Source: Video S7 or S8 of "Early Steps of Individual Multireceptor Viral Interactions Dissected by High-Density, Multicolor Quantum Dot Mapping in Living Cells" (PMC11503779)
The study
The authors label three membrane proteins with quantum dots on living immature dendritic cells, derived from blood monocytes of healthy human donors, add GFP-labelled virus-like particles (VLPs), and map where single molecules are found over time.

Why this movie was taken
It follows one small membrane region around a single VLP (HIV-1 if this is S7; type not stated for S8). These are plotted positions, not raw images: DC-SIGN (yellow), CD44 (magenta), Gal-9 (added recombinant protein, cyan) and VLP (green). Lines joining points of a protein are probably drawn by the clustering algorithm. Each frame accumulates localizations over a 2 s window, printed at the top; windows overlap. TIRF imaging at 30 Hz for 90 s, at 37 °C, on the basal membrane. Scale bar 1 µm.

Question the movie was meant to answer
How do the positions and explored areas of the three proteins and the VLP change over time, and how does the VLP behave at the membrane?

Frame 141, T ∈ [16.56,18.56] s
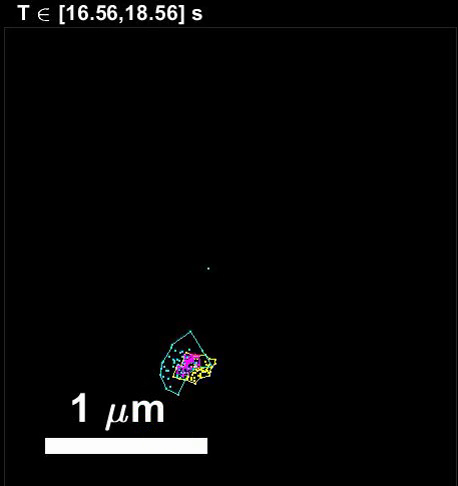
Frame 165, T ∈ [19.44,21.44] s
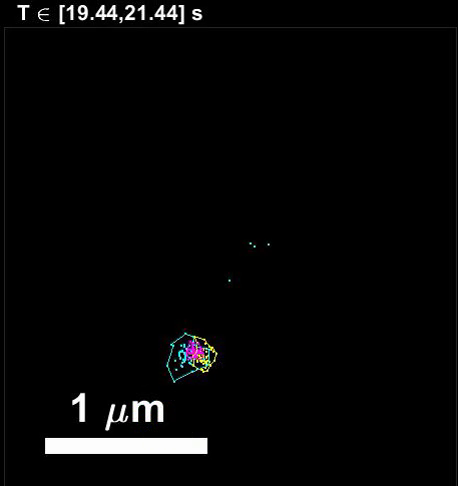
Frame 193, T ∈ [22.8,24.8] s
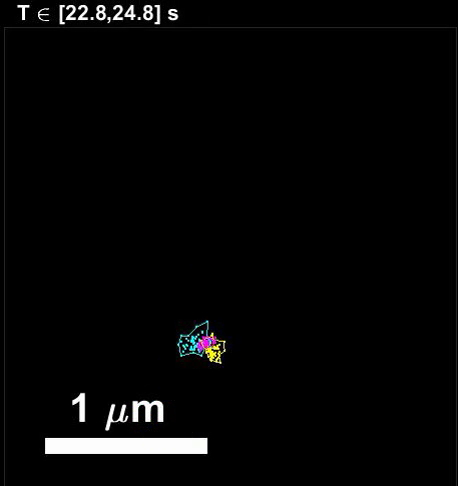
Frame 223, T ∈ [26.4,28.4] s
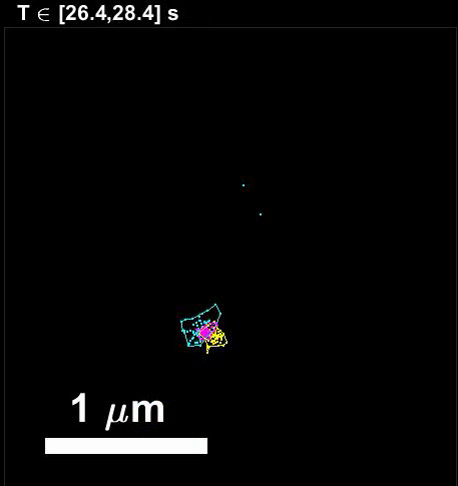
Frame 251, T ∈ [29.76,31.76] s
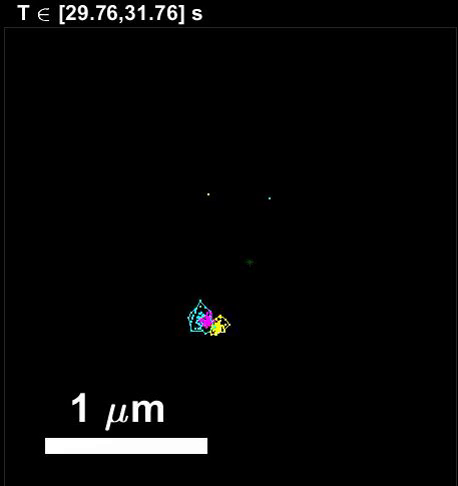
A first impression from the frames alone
The three-protein row slowly rotates while keeping its order and spacing. Seen in frames, estimated by eye: the line from Gal-9's dense zone through CD44 to DC-SIGN lies near 10–15° to the horizontal in windows around 17–28 s, about 25° at 39–56 s, and about 35–40° from 60 s to the end. The Gal-9–DC-SIGN separation stays near 0.11–0.16 µm. The notes treat the row as having a fixed offset and give colour misregistration as a main explanation. A constant channel shift cannot rotate by 20–30° while the platform moves only about 1 µm. Inference: part of the row is a real structure, turning with the cortex or under uneven drag. The early angle is less certain because Gal-9 is broad and asymmetric there.

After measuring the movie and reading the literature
Three-protein row tilts, but rotation is not proven
In one filmed event, the line from Gal-9 through CD44 to DC-SIGN tilts by about 20 degrees in a minute, but the row is about as long as the microscope's stated colour-alignment error, so the tilt cannot be read as a physical turn.

On the underside of one living dendritic cell, three labelled proteins lie in a short row: Gal-9, CD44, DC-SIGN. The row moves about 0.9 µm while a virus-like particle accumulates on it. The first reader saw it slowly turn.

The test that would decide this, bead registration along the path, cannot be run from the movies. A fixed reference in the Gal-9 channel is also missing.

The tilt itself is clear in this one event (1 of 1). The Gal-9 to DC-SIGN line goes from 12-20° before 35 s to 32-37° after 60 s, while the separation stays at 113-141 nm. In separate 2.2 s blocks it changes by 20.3±1.8° per minute, and by 17.7±2.3° when everything before 30 s is dropped. Cross-correlation on the second rendering of the same event gives 20 to 36°. The underlying displacement is about 40 nm. The two halves of the row do not turn alike: the Gal-9 to CD44 half turns more, the CD44 to DC-SIGN half only weakly.

Moving from tilt to rotation needs a zero point. The authors report alignment errors of 85, 96 and 80 nm, about 128 nm combined for the two ends, which is the row's own length. A constant shift cannot rotate, as the reader says, but a constant shift plus a small true change can look like rotation.

Neighbouring patches give a divided answer. At 60-75 s the right patch has nearly the platform's Gal-9 to DC-SIGN offset, 135 nm at 36° against 132 nm at 32°. The bottom patch does not, at 83°. That is 1 of 2, and the similar whole-field value comes mostly from the right patch. For Gal-9 to CD44, 1 of 3 patches is close. Subtracting the right patch's offset turns the tilt into an approach of the two ends; subtracting the bottom patch's leaves a turn of about 15°. Drift is equally undecided: the Gal-9 to DC-SIGN y offset falls in one patch and rises in the other. A near-fixed DC-SIGN spot limits drift only loosely.

The paper shows snapshots and plots radius and counts, not angle, and its Fig 3D does not obviously show a turn. The nearest method paper opened asks for registration better than 20 nm for such distances. My searches found no report of a rotating tripartite platform.

Verdict: a real tilt in the plot, from a 40 nm relative shift in one event. Registration plus a small shift is the leading explanation at about 45%, rotation about 22%. Neither is shown, and other cells were not measured.

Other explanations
1) Physical rotation of a tripartite structure (about 22%). FOR: nearly constant length; the C-Y change (-24,+42) nm is about what a 20° turn of (127,32) nm gives; shared slow motion (r=0.52-0.86); patches disagree, so some offsets are not registration. AGAINST: C-M and M-Y do not turn alike; unknown zero point.
2) Differential channel or camera drift (about 15%). FOR: two cameras; bottom patch C-Y dy also rises, 48, 95, 122 nm. AGAINST: right patch C-Y dy falls, 131 to 71-80 nm. So 1 of 2 patches goes each way, both noisy (15-43 nm). A DC-SIGN spot moved about 20 nm in x with no steady y trend over 50-82 s, though its 5 s medians scatter by about 40 nm in y, so it constrains drift only loosely. Gal-9 drift is untested.
3) Changing emitters within one unresolved spot, or crosstalk (about 13%). FOR: near-constant 67 localizations per window in Fig 3F; 5-10% crosstalk. AGAINST: one single emitter seen in three channels would give a constant offset.
4) Distortion along the path (about 5%). AGAINST: 42 nm over about 0.8 µm needs a 5% scale error, which over a 30 µm field far exceeds the stated 80-96 nm.

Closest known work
PMC11503779 (opened): the source; same event, radius and proximity, no orientation analysis found. 
PMC3661486 (passages opened): nearest method paper. It tracks receptor dimers and oligomers with multicolor quantum dots, with pair distances and correlated motion, and says wide-field set-ups need registration better than 20 nm and periodic bead mapping. Different receptors and far better registration. What is left as new is only an unreported 20° tilt in one event, whose cause is open.
PMC7920521 (passages opened): calibration and affine registration for single-molecule microscopes; no biology.
PMC10065798, PMC12456409, PMC5638882 (only the openings in search results): Siglec-1 nanoclusters and HIV-1 in dendritic cells; Gal-9 organizing CD44 in dendritic cells; rotation of rod-shaped cargo. Related topics; rotation of a receptor row is not mentioned in those openings.

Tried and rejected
Broad early Gal-9 windows as the cause: rejected, the C-Y slope persists from 30 s. 
Linear scale error along the path: rejected on size. 
Common time-dependent shift in all patches: the 2 measurable patches go in opposite directions, with large scatter, so neither shown nor excluded. 
Registration from other cells: offsets differ and are often multi-peaked, e.g. C-Y (0,-45) nm in si_012 and (201,101) nm in si_011, so they give no common correction. 
Whole-field cross-correlation as a registration map: gives (99,86) nm overall, but is dominated by one patch, and by epoch its C-Y is (112,148), (106,73), (73,93) nm from 45 s on; weaker before. 
The per-patch cross-correlation crashed at the bottom patch, so that patch rests on centroids from a check. Sparse early patch peaks in a check were treated as noise. The "artefact" label is a judgement that non-biological causes are together more likely; it was not demonstrated.

